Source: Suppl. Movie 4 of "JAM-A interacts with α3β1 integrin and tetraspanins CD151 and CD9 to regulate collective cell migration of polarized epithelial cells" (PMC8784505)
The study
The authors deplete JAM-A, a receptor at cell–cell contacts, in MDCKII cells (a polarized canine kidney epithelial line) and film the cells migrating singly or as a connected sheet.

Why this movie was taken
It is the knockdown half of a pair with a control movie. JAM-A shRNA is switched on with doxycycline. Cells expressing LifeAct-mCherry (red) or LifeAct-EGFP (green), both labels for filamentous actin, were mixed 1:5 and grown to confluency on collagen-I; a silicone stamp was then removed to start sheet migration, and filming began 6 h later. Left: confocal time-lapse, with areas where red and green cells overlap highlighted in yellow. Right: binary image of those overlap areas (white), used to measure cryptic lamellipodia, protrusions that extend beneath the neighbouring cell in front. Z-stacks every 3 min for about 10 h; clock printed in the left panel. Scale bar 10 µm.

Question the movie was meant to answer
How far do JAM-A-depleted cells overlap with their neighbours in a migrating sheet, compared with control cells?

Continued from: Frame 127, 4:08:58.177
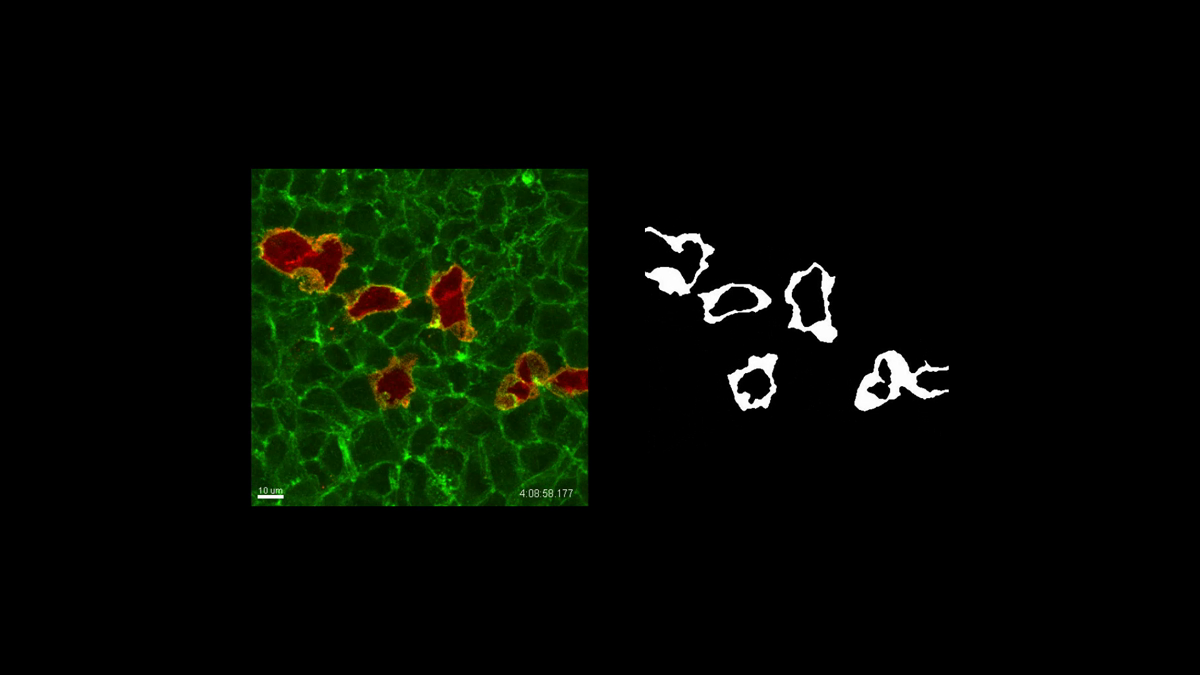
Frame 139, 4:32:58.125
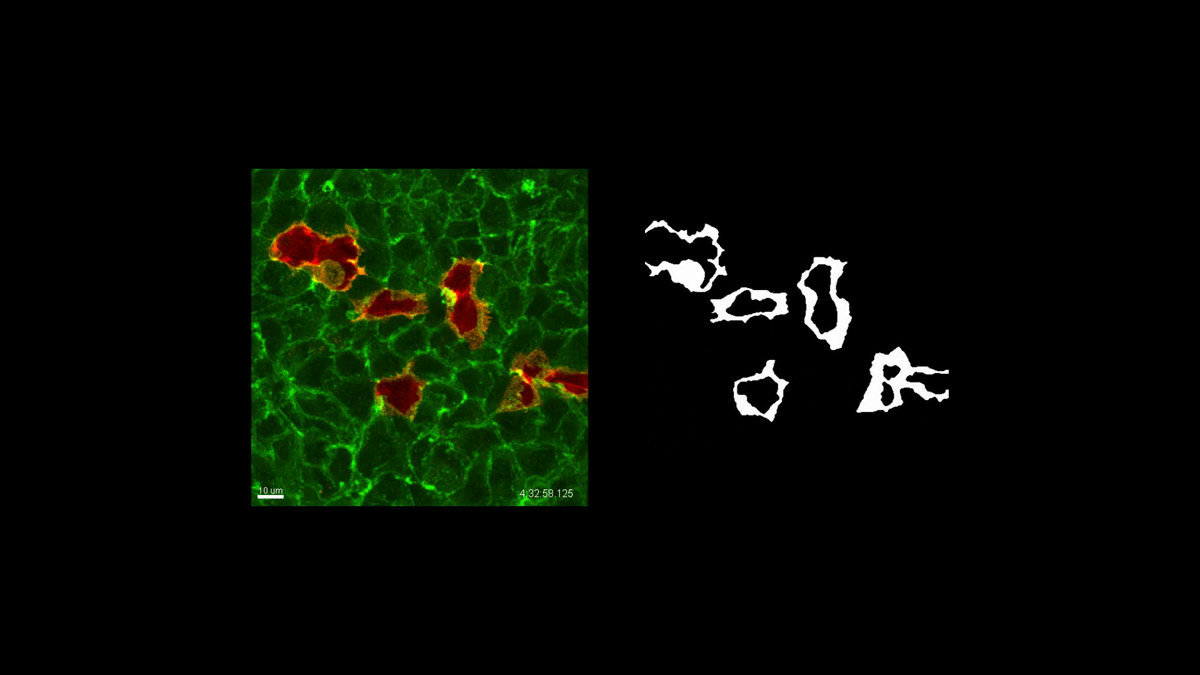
The JAM-A-depleted followers keep advancing while their overlaps change from lobes to thinner rims or move along the cell front. The central pair stretches and separates into two core bulges. By 4:30 its forward-corner lobe has given way to a spiky LifeAct-mCherry fringe along the front member's forward side, as if the core were moving into its own protrusion. At their rear border, bright LifeAct-EGFP fills a new notch by 4:33, probably a neighbour pushing in. The cell behind gains about 6 µm as its pointed front broadens into a blunt lobe.

The followers' lateral lobe rounds into an EGFP-rimmed disc about 11 µm wide by 4:18, and their core curves around it by 4:33. I now doubt it is simply their own lamellipodium; a rounded EGFP neighbour stacked with them fits better.

The lower rear cell narrows its rear overlap and its front arm to a spike as its core enlarges. Near the gap, the rearmost daughter's EGFP-outlined patch disappears by 4:18, leaving a triangular trailing overlap whose tip stays put, probably still adherent.

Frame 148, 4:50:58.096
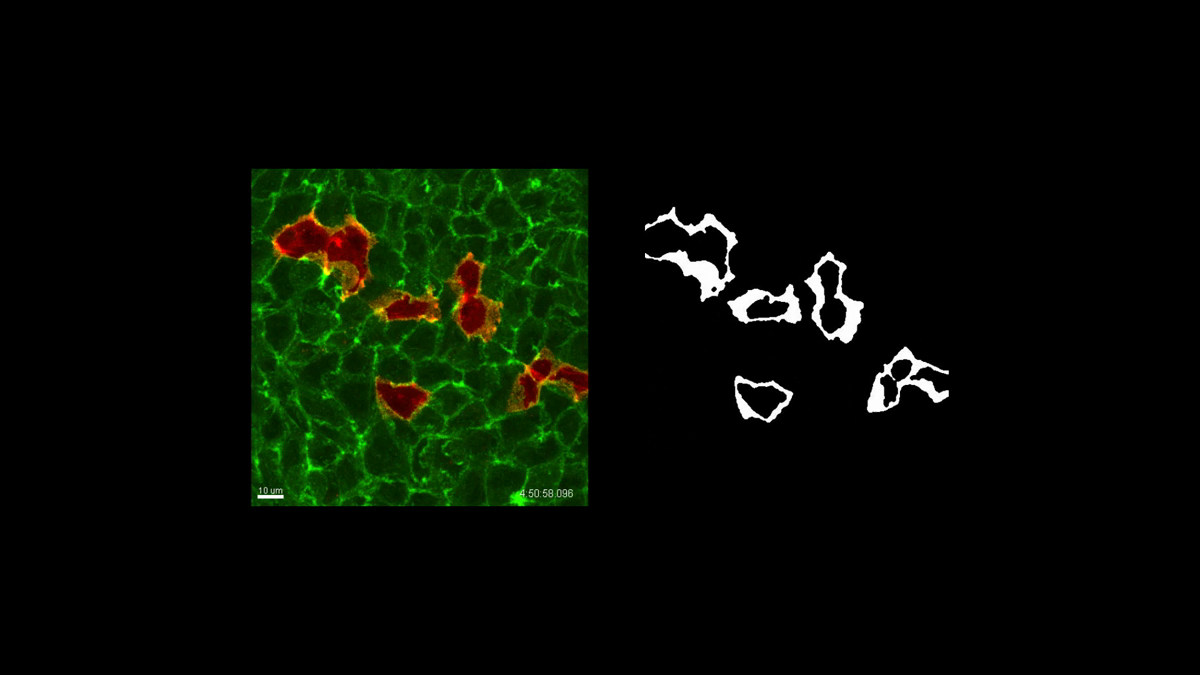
The JAM-A-depleted followers keep advancing, now partly by pulling in their rears. In the cell behind the central pair, the front turns into a broad, actin-rich edge with a side spike by 4:39–4:42. The rear starts moving only after that, gaining about 7 µm against 4–5 µm at the front, so the cell shortens. Its rear overlap widens meanwhile, probably base left behind by the advancing core, though a neighbour beneath would look similar.

In the central pair, bright LifeAct-EGFP fades from the rear notch by 4:45, suggesting a brief neighbour incursion, while the front member's spiky fringe becomes a continuous forward lobe.

The followers' forward edge gains about 6 µm, but the EGFP-rimmed disc opens into a curved lobe with a ragged tip, so part of it may be their own protrusion after all. The lower rear cell loses its front spike by 4:48 and becomes a triangle with a thin rim. Near the gap, the rearmost daughter's trailing tip creeps forward about 4 µm, so its adhesion is slipping, and the broad lobe around its sister shrinks.

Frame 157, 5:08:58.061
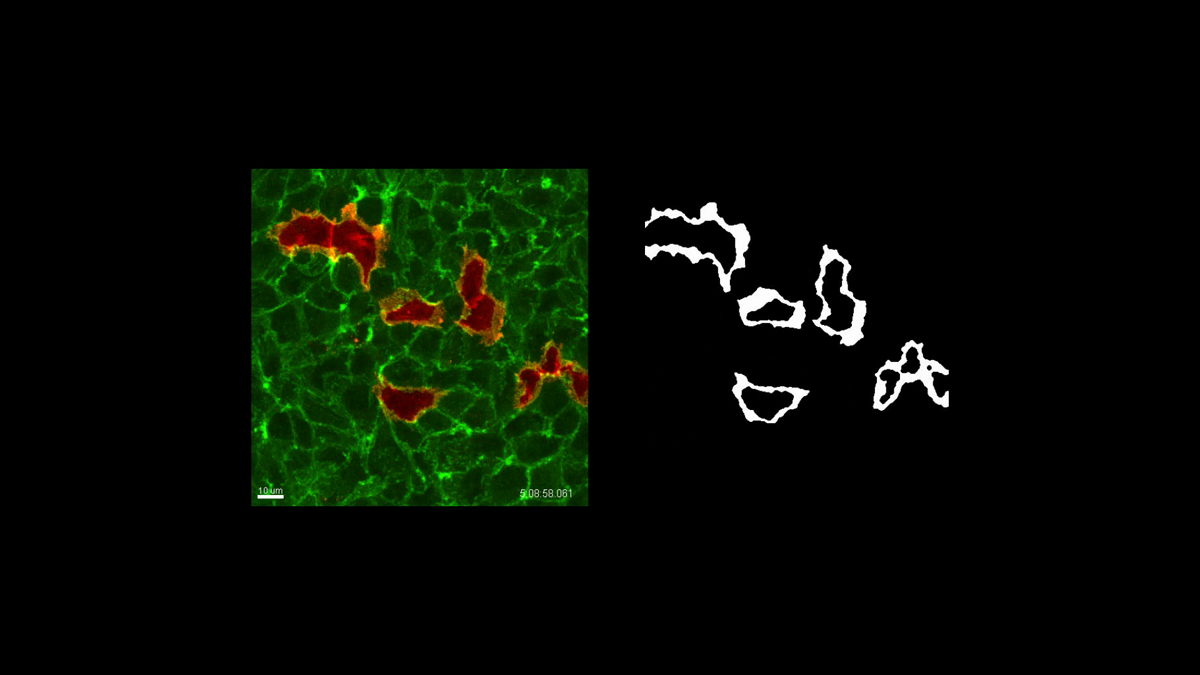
The JAM-A-depleted followers swap a lateral protrusion for a forward one. Their curved flank lobe collapses mainly by 5:00, leaving a pointed spike beside a rounded EGFP neighbour. The vacated area becomes EGFP-only and the mCherry core does not fill it, so the followers withdrew their own sheet; this strengthens the view that much of the "disc" was theirs. Their forward overlap broadens from about 5:03, their front gains roughly 5 µm, and a new lobe sprouts on the opposite flank by 5:09.

In the cell behind the central pair, overlap moves from the rear tip onto the rear flank: the tip draws in about 4 µm while the core keeps its area (about 90–100 µm²). Speckled LifeAct-EGFP over the flank around 4:57–5:06 makes a neighbour beneath plausible, but the body may equally have slid relative to its own spread base. EGFP also brightens again in the pair's rear notch around 4:57–5:00, beside a new rearward spur.

The lower rear cell resumes protrusion, pushing a pointed front about 6 µm while its rear corner stays fixed, so it stretches. Near the gap, the rearmost daughter's overlap thins to a rim as its core broadens.

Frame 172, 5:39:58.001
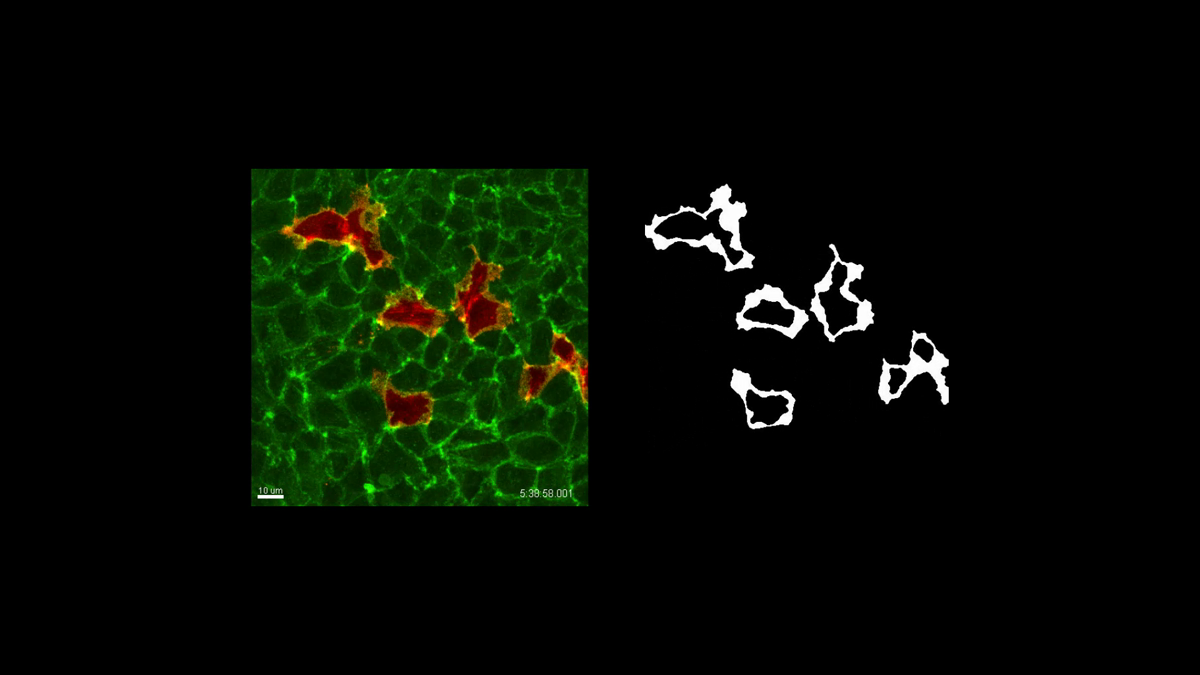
The JAM-A-depleted followers switch their overlap to the opposite flank. Their new flank lobe broadens steadily to about 5:30, while the forward rim thins almost to a line and the old spike shortens. By 5:40 overlap cuts deep into the front cell's core around a small LifeAct-EGFP-outlined patch. A neighbour is therefore probably stacked with it, so this area is not all the follower's own protrusion. A blunt overlap forms at the forward tip as the rear moves up about 4 µm.

In the cell behind the central pair, the core reclaims its rear flank, mainly after 5:24, with the outer edge almost unchanged, supporting a transient neighbour incursion.

The central pair loses its forward-corner lobe by 5:18–5:24 and spreads on its forward flank instead. Its rear member sprouts a side lobe from about 5:24 and its tail thins to a strand, probably still adherent.

The lower rear cell withdraws its pointed front about 5 µm while its rear corner stays put and swells, so its stretch did not become sustained advance. Near the gap, overlap thickens between the sisters.

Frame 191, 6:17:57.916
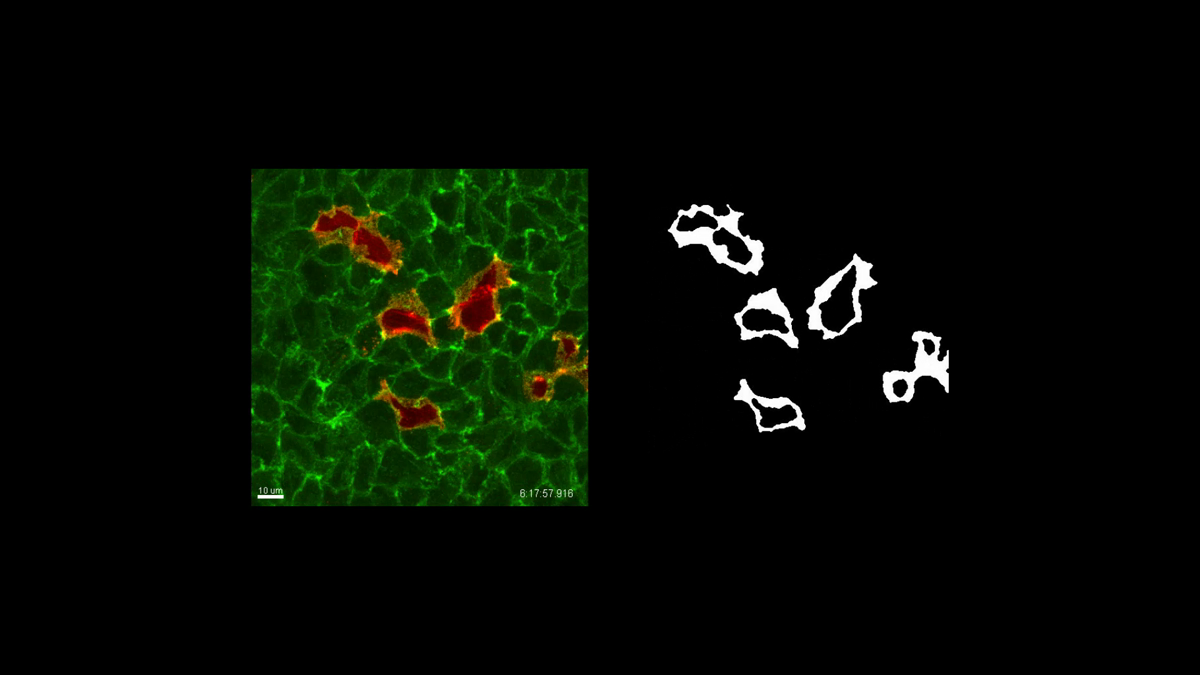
The JAM-A-depleted followers catch up mainly by pulling in their rear: it moves about 9 µm, over half of that by 5:54, against roughly 3 µm at the front, so they shorten. Their flank lobe with its LifeAct-EGFP patch collapses to a spike by 5:57, so that stacking was temporary, and overlap builds on the opposite flank.

The central pair loses its tail by 5:45 and repolarizes. The rear member's side lobe grows into a point as the front member's lobe retracts, and core fills the notch between them. A thin overlap strand links the pair to the cell behind, on and off from about 5:51 to 6:12, then is lost.

That cell stalls, yet overlap widens into its core by 5:45–5:51 with its outer edge nearly fixed, probably another neighbour incursion. The lower rear cell regains about 3 µm at its front as its swollen rear corner thins to a tail. Near the gap, overlap almost fills the rearmost daughter around 5:51, then its core re-forms by 6:06, again reversible.

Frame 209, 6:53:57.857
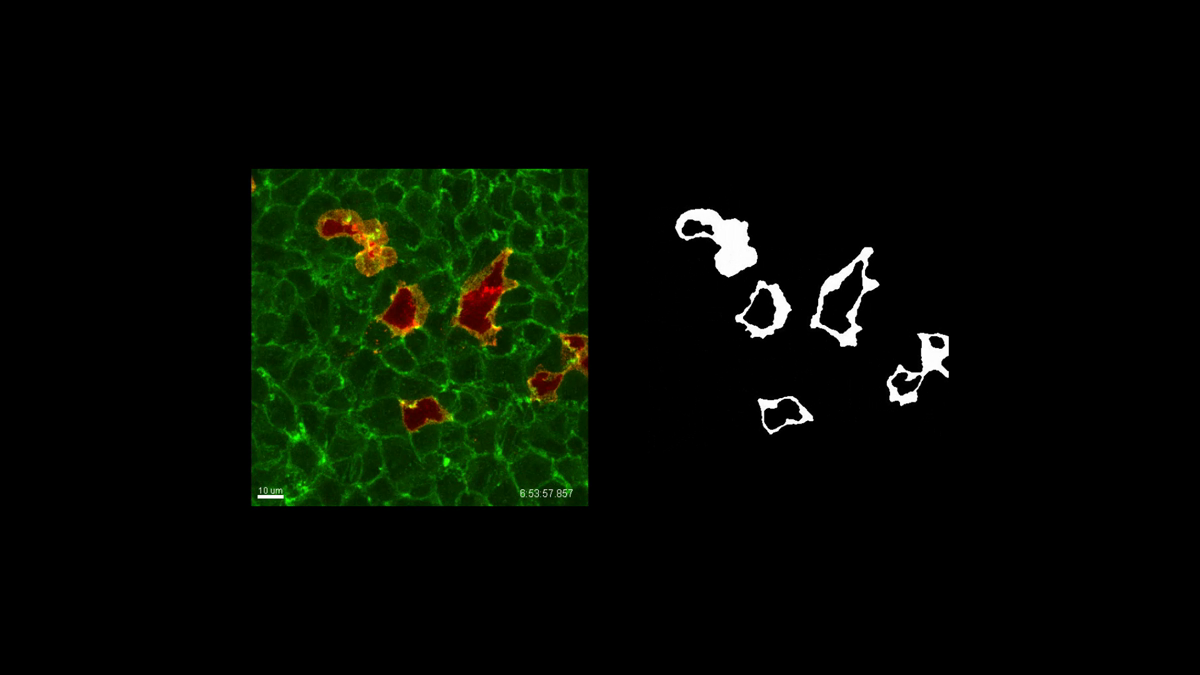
The front JAM-A-depleted follower is probably dividing. Its body rounds by about 6:24–6:30 while overlap thickens around a shrinking core. The core is still just visible at 6:48 but gone by 6:54, when the body has split into two rounded lobes. As in the earlier divisions, neighbours probably reach beneath the rounded cell, so this fully masked area should not count as its own cryptic protrusion. Its rear partner keeps a core.

The cell behind the central pair reclaims its overlapped flank from about 6:42 as its outer edge changes much less, again favouring withdrawal of a neighbour. By 6:54 it is compact, with most overlap now facing the gap.

The lower rear cell's tail thins, then withdraws by about 6:48. Its rear gains some 10 µm against about 3 µm at the front, consistent with adhesion release. The central pair stretches a forward tip about 5 µm and sprouts a lobe sideways. Near the gap, the rearmost daughter respreads into a larger core, keeping only a thin link to its sister.

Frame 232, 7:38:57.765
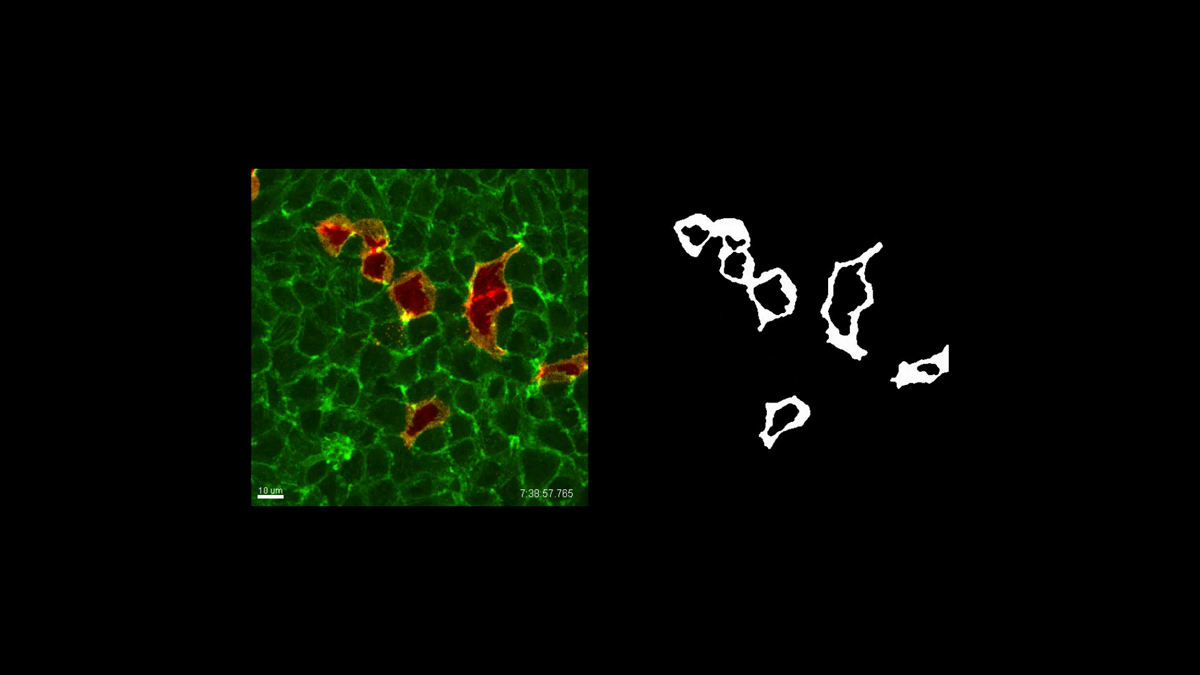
The divided JAM-A-depleted follower re-establishes its daughters unequally. One regains a core from about 7:00 and enlarges it, while its sister stays almost wholly overlapped, showing a small core again by 7:39. Bright LifeAct-mCherry marks their shared contact, probably a new junction. The mitotic overlap is again reversible. By about 7:18 the recovering daughter links through overlap to the cell behind the central pair, which shifts about 6 µm, enlarges its core and keeps an EGFP-bright spur.

The central pair pulls at both ends: one spreads a broad lobe from 7:09 to 7:18 that later tapers to a point, while the opposite tip thins to a stalk, perhaps held by adhesions. The lower rear cell, thin-rimmed until about 7:18, then repolarizes into a pointed tail and blunt, overlapped front. Near the gap, overlap breaks up the rearmost daughter's core by 7:33.

Among the EGFP cells, a star-shaped actin ring appears by 7:33 and becomes a blebby cluster by 7:39, probably a dying cell being extruded; in other epithelia, neighbours surround such a cell with lamellipodia and actomyosin cables [PMC7810754].

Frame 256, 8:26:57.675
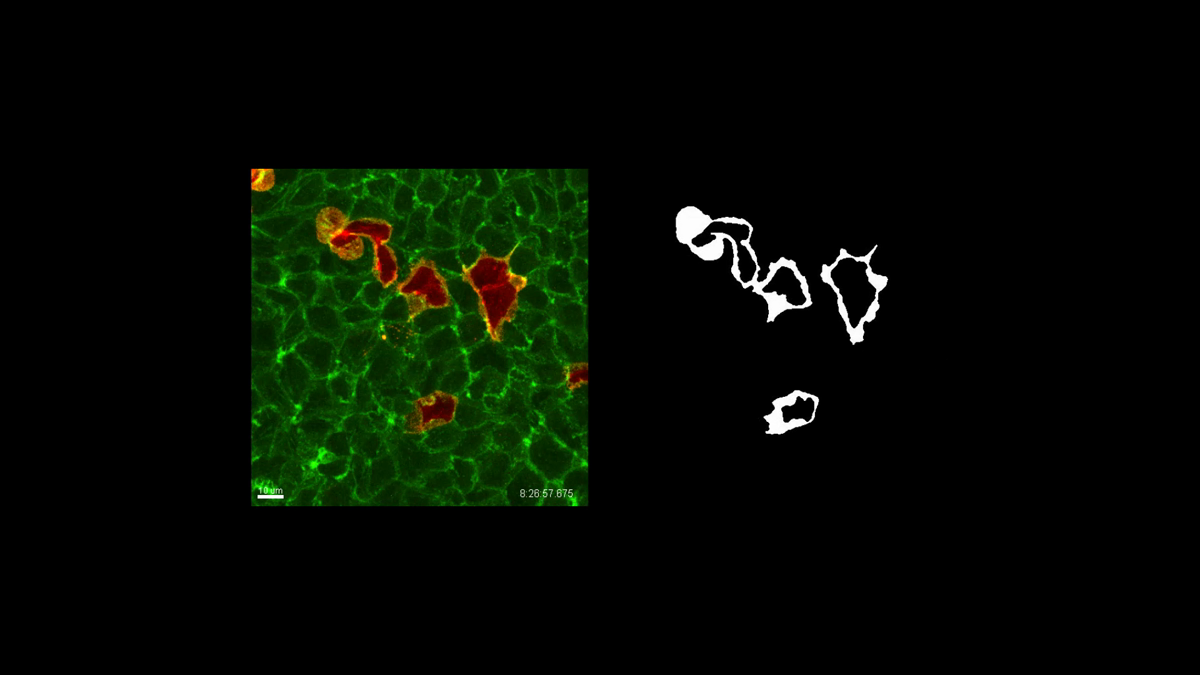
The rear partner of the JAM-A-depleted followers is now dividing. It rounds by 7:48, overlap closes over its shrinking core by 8:12, and two rounded bodies are present by 8:15, so its fully masked area is probably again neighbours reaching beneath, not its own cryptic protrusion. Meanwhile the earlier daughters become more equal: the overlapped sister regains its core by about 7:57, and both elongate with thin rims.

The cell behind the central pair loses its bright EGFP spur. From about 8:03 a broad overlap forms at its rear and indents the core there, although the core as a whole enlarges; it could be its own spread rear or a neighbour beneath. The lower rear cell clears its tail by 8:03, but by 8:27 overlap invades its core around an EGFP-lined patch while its rear edge does not extend backward, which fits a neighbour's incursion better.

The central pair pulls in its tapered tip about 5 µm, keeps its thinning stalk and sprouts a side lobe by 8:27. The rearmost daughter near the gap draws its rear forward about 15 µm and now lies at the limit of the field. The suspected extrusion remains unproven: the first EGFP cluster breaks into clumps by 8:00, and a similar one near the followers comes and goes between 7:54 and 8:12.

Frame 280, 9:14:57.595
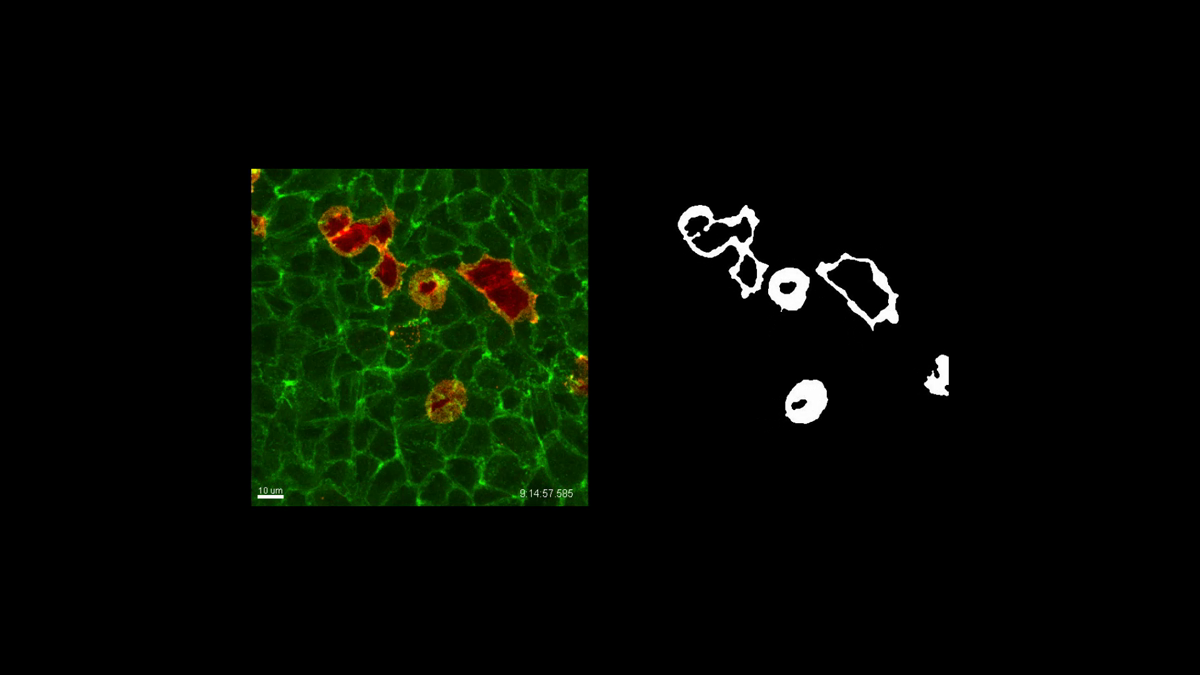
Two more JAM-A-depleted cells round up, probably entering mitosis. The cell behind the central pair narrows its rear overlap to a thin tail by 8:51, is nearly round by 9:03–9:06, and by 9:15 is a disc about 16 µm across with only a small core. The lower rear cell absorbs its rear point by 8:51 and stays elongated until 9:06–9:09, then rounds within minutes as overlap nearly covers it. Neither has split yet. As before, neighbours probably reach beneath both, so this overlap should not count as their own protrusion.

The rear follower's newly formed daughters recover unequally: one enlarges its core from 8:36, while its sister shows a small core by about 8:45 that widens only by 9:09–9:15, with bright LifeAct-mCherry at their shared contact.

The central pair withdraws its spike and stalk, then stretches diagonally with a mostly thin rim, its rear corner swelling around 8:51 before tapering. Near the gap, the rearmost daughter sends ragged overlap backward by nearly 10 µm until about 9:03–9:06, then shortens it.

